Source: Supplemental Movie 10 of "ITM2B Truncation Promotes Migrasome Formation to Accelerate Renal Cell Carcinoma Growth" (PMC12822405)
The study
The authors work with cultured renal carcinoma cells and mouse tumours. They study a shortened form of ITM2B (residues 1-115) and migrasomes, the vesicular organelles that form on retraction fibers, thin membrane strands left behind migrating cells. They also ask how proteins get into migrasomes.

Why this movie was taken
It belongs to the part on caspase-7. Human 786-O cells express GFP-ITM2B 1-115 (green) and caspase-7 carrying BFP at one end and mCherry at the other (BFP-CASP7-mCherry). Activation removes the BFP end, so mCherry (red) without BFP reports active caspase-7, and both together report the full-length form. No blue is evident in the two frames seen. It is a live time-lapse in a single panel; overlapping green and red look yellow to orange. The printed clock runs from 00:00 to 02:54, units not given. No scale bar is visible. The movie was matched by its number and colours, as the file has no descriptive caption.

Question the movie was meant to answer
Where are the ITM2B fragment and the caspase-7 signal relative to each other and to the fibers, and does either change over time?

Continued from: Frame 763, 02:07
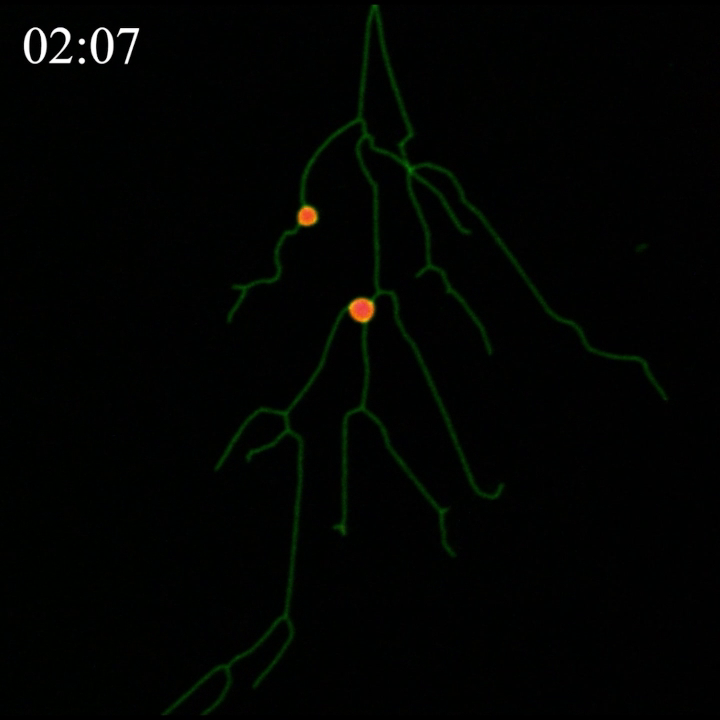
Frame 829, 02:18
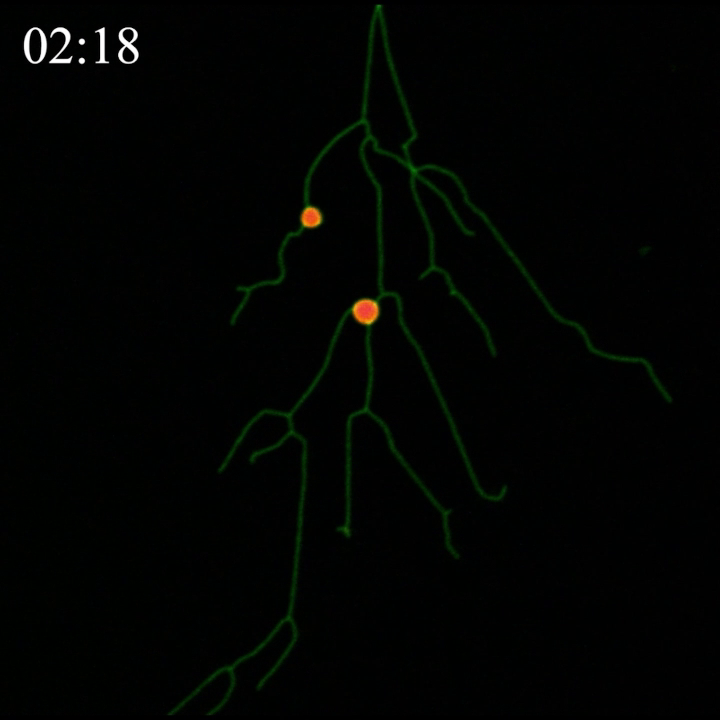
The two remaining migrasomes keep swelling slowly together, each about 3% wider than at 02:07. The rise is small but steady and well above flicker, so the joint growth continues and further favors a shared supply or osmotic swelling over exchange between the two.

mCherry fills both bodies while none is detectable along the fibers and only a trace remains at the tip. Either the lumens exchange little with the fibers, for instance because of narrow necks, or flow is too slow or dilute to see. GFP-ITM2B still lines the unretracted fibers and edges both bodies, so the membrane scaffold remains intact, and everything drifts together with the off-side speck.

BFP drifts down by about a tenth in both cores. Dilution by the added volume would account for most of that, so this interval gives no separate evidence of caspase-7 cleavage, but the BFP lost earlier does not come back.

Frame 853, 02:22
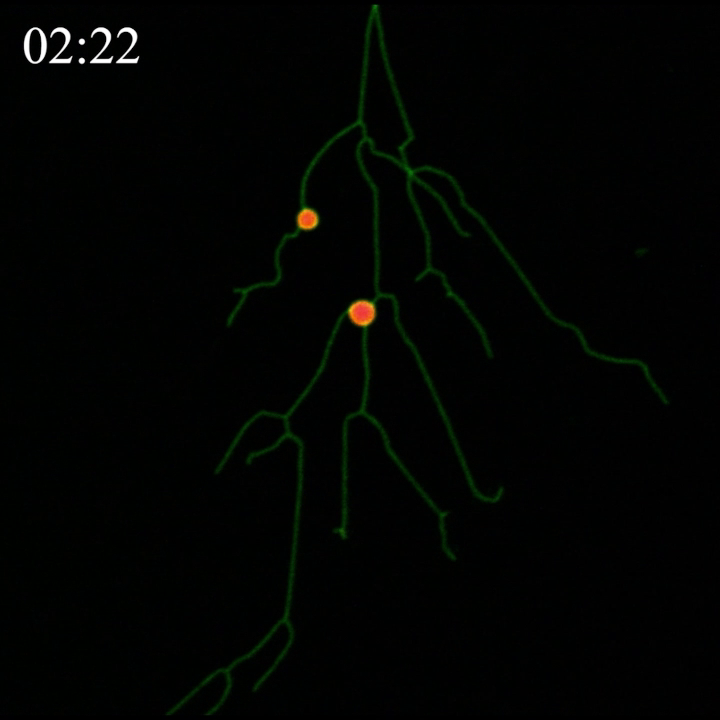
The two surviving migrasomes continue to swell, each keeping its caspase-7 in a rounded, membrane-bound lumen. Both are about 2% wider than at 02:18, a small step but a steady one that exceeds flicker. Neither body shrinks as the other fills, so there is again no sign of exchange between them.

The GFP-ITM2B fragment still forms a continuous rim around each mCherry-rich core, which argues against a gross membrane rupture like the leakage considered for the tip body. The fibers stay unretracted and keep their GFP-ITM2B lining, with no mCherry detectable along them. The network and the off-side speck drift together, so anchorage is unchanged.

BFP changes little in either core over this short interval, so it shows no new sign of caspase-7 processing.

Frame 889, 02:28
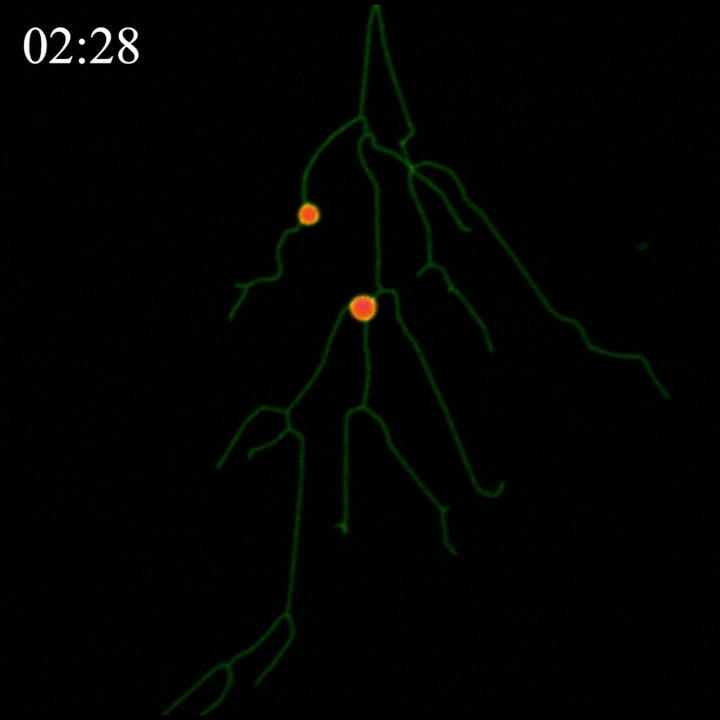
The two surviving migrasomes grow only about 1% in this interval, while their BFP signal slips again. Each keeps its mCherry-caspase-7 and its place on its fiber. The GFP-ITM2B lining, the membrane rims and the weak tip remnant all persist, and the network drifts together with the off-side speck.

The mCherry in both cores remains at the top of the display range, so its steadiness cannot rule out bleaching or dilution. The containers, though, are visibly intact: any active caspase-7 inside is not breaking down the surrounding membrane. The enzyme may have few structural targets there, or much of it may still be uncleaved.

BFP falls by about a tenth in the central core and by about a fifth in the curved-fiber one, more than the slight growth would dilute it. That is the direction caspase-7 cleavage with loss of the BFP fragment would give, but bleaching would look the same.

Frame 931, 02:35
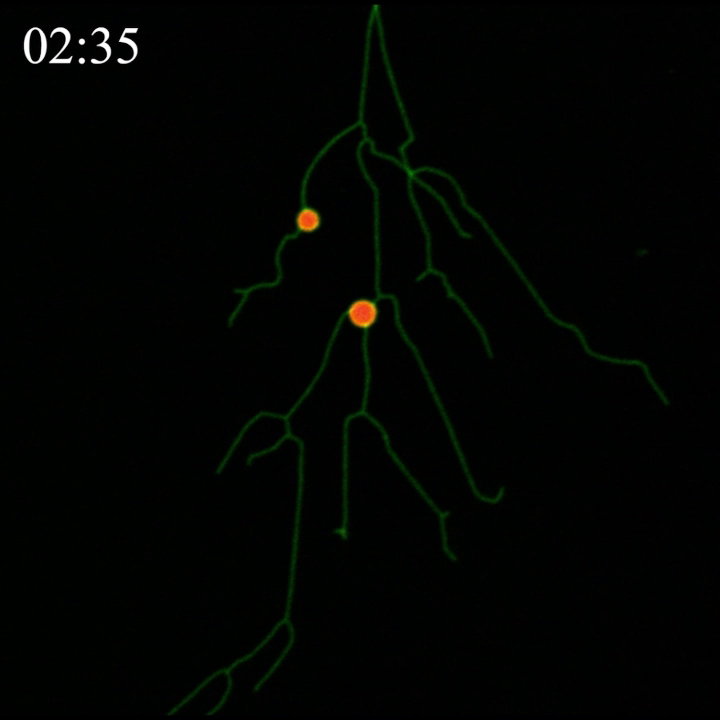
Both surviving migrasomes swell again by about 3%, each a rounded, caspase-7-filled lumen with a GFP-ITM2B rim, and BFP drops sharply in both. Neither body shrinks as the other grows, which again gives no sign of exchange between them; a shared supply or osmotic swelling fits the joint growth better than drainage.

BFP in the central core falls by almost a third, and by about a quarter in the curved-fiber one, while GFP on the fibers stays nearly level. Added volume would dilute it by only about a tenth, and a field-wide fluctuation should have dimmed GFP too. Progressive cleavage of caspase-7 with loss of the freed BFP fragment fits, but BFP bleaching remains an alternative that this merged image cannot exclude.

The fibers keep their GFP-ITM2B lining, and no mCherry returns to them or to the deflated branch-point and fork sites. Branch points, migrasomes and the off-side speck shift together, so this is field drift, with anchorage intact.

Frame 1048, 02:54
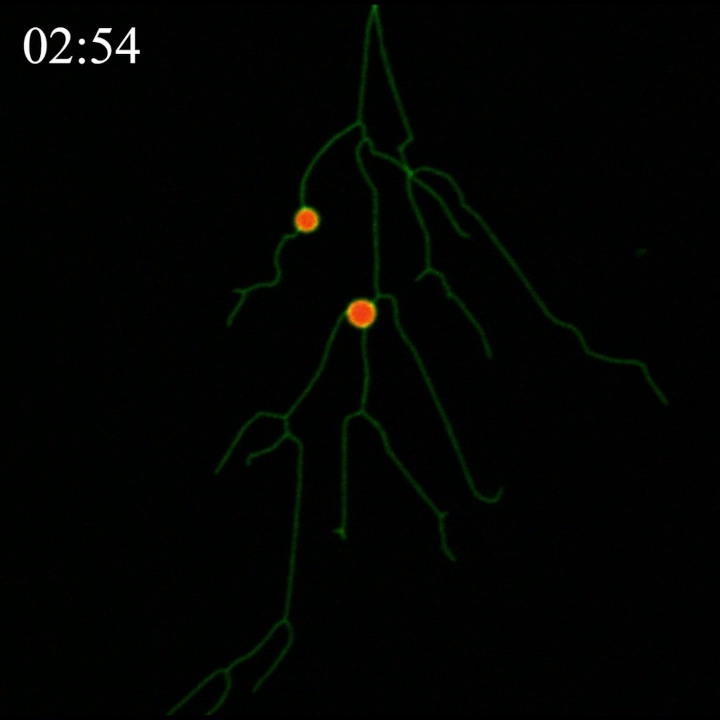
Both surviving migrasomes are slowly swelling in place. The central one becomes about 4% wider and the curved-fiber one about 7%, so the smaller body grows more in proportion. Growth in both argues against one draining into the other and fits a shared supply, probably through fiber lumens, or osmotic swelling. Water entry alone should dim mCherry, but that signal is at the top of the display range, so dilution could be hidden.

BFP falls by roughly 40% further in both cores and ends close to the fiber level in the curved-fiber body and low in the central one. The two bodies lose it in parallel. Increasing dominance of cleaved caspase-7 would give this if the freed BFP fragment is degraded or leaves. BFP bleaching under shared illumination would also act on both at once, and swelling adds some dilution.

GFP-ITM2B still lines the anchored fibers, somewhat dimmer than at the start, and marks the tip remnant, while mCherry-caspase-7 is essentially limited to the two swollen lumens. The fragment's presence is therefore not sufficient for retention; whether it recruits caspase-7 remains untested here.

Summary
Retraction fibers left by a 786-O cell hold membrane swellings, probably migrasomes, that concentrate soluble caspase-7. At 00:00 GFP-ITM2B 1-115 lines every fiber, while caspase-7 carrying both mCherry and BFP occupies only five swellings. The same image is repeated until 00:10. The small swellings then fail one by one: a branch-point body by about 00:15, then the distal-fork and tip bodies by about 01:00, the tip leaving a GFP remnant with a trace of mCherry.

The central and curved-fiber migrasomes swell and round up in place from 00:11 to the end, with slower stretches but no lasting pause. The central body ends at roughly 2.6 times its initial diameter and the curved-fiber one at about twice. Drainage from small neighbors may have helped early, but cannot explain growth after 01:10; the fibers or the unseen cell body are likelier sources. BFP in the two survivors changes little overall between about 00:48 and 01:35, then falls in both to a small fraction by 02:54. The fibers stay anchored throughout.

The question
The movie answers this partly. Location is clear: at every time the ITM2B fragment lines fibers and rims the larger swellings, while detectable caspase-7 is confined to swellings and the tip remnant (00:00, 02:54). Change is also clear: the fragment's fiber pattern persists, dimming by about a fifth, as caspase-7 disappears from three small bodies and two large ones fill (00:00, 00:48, 01:25, 02:54). Processing is less certain. BFP shows full-length caspase-7 at the start; it rises in the central body until about 00:35, is still strong at 01:25, and is largely gone by 02:54 while mCherry remains. That fits increasing cleaved caspase-7. Dilution alone is too small to explain it, since added volume would only halve BFP after 01:35 and it falls five- to sixfold, but bleaching is not excluded. Without a comparison lacking ITM2B, recruitment by the fragment is not tested.

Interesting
1. Small swellings collapse while large ones grow. This could be pressure-driven coarsening through connected lumens, local leakage, or independent failure of swellings with too little stabilizing tetraspanin, as in other cells where some swellings shrink back while tetraspanin 4-rich ones persist (PMC9950420). I am fairly sure of the pattern, unsure of the mechanism. Photobleaching or photoactivating cargo in one body, or laser-cutting the fiber between two, would test exchange; a tetraspanin 4 marker would test stabilization.

2. The survivors enlarge many-fold in apparent volume, even after the small bodies empty. Continued supply of cytosol is plausible, as in other migrasomes (PMC9786993), with osmotic swelling as an alternative; mCherry is at the top of the display range, so it cannot show whether cargo keeps pace. Unsaturated volumetric imaging with an inert cytosolic marker would separate selective loading from bulk filling, and severing the fiber toward the cell would test the supply.

3. BFP falls in both survivors after about 01:35, at similar proportional rates and faster toward the end. Simple bleaching under constant illumination should not begin late and speed up, so caspase-7 activation that feeds on itself is attractive. But inflow could have masked earlier bleaching, swelling adds dilution, and the synchrony in two separate bodies also fits a shared imaging cause. My confidence in activation is moderate. Separate-channel BFP/mCherry ratios, with an uncleavable caspase-7 and a caspase inhibitor, would test it.

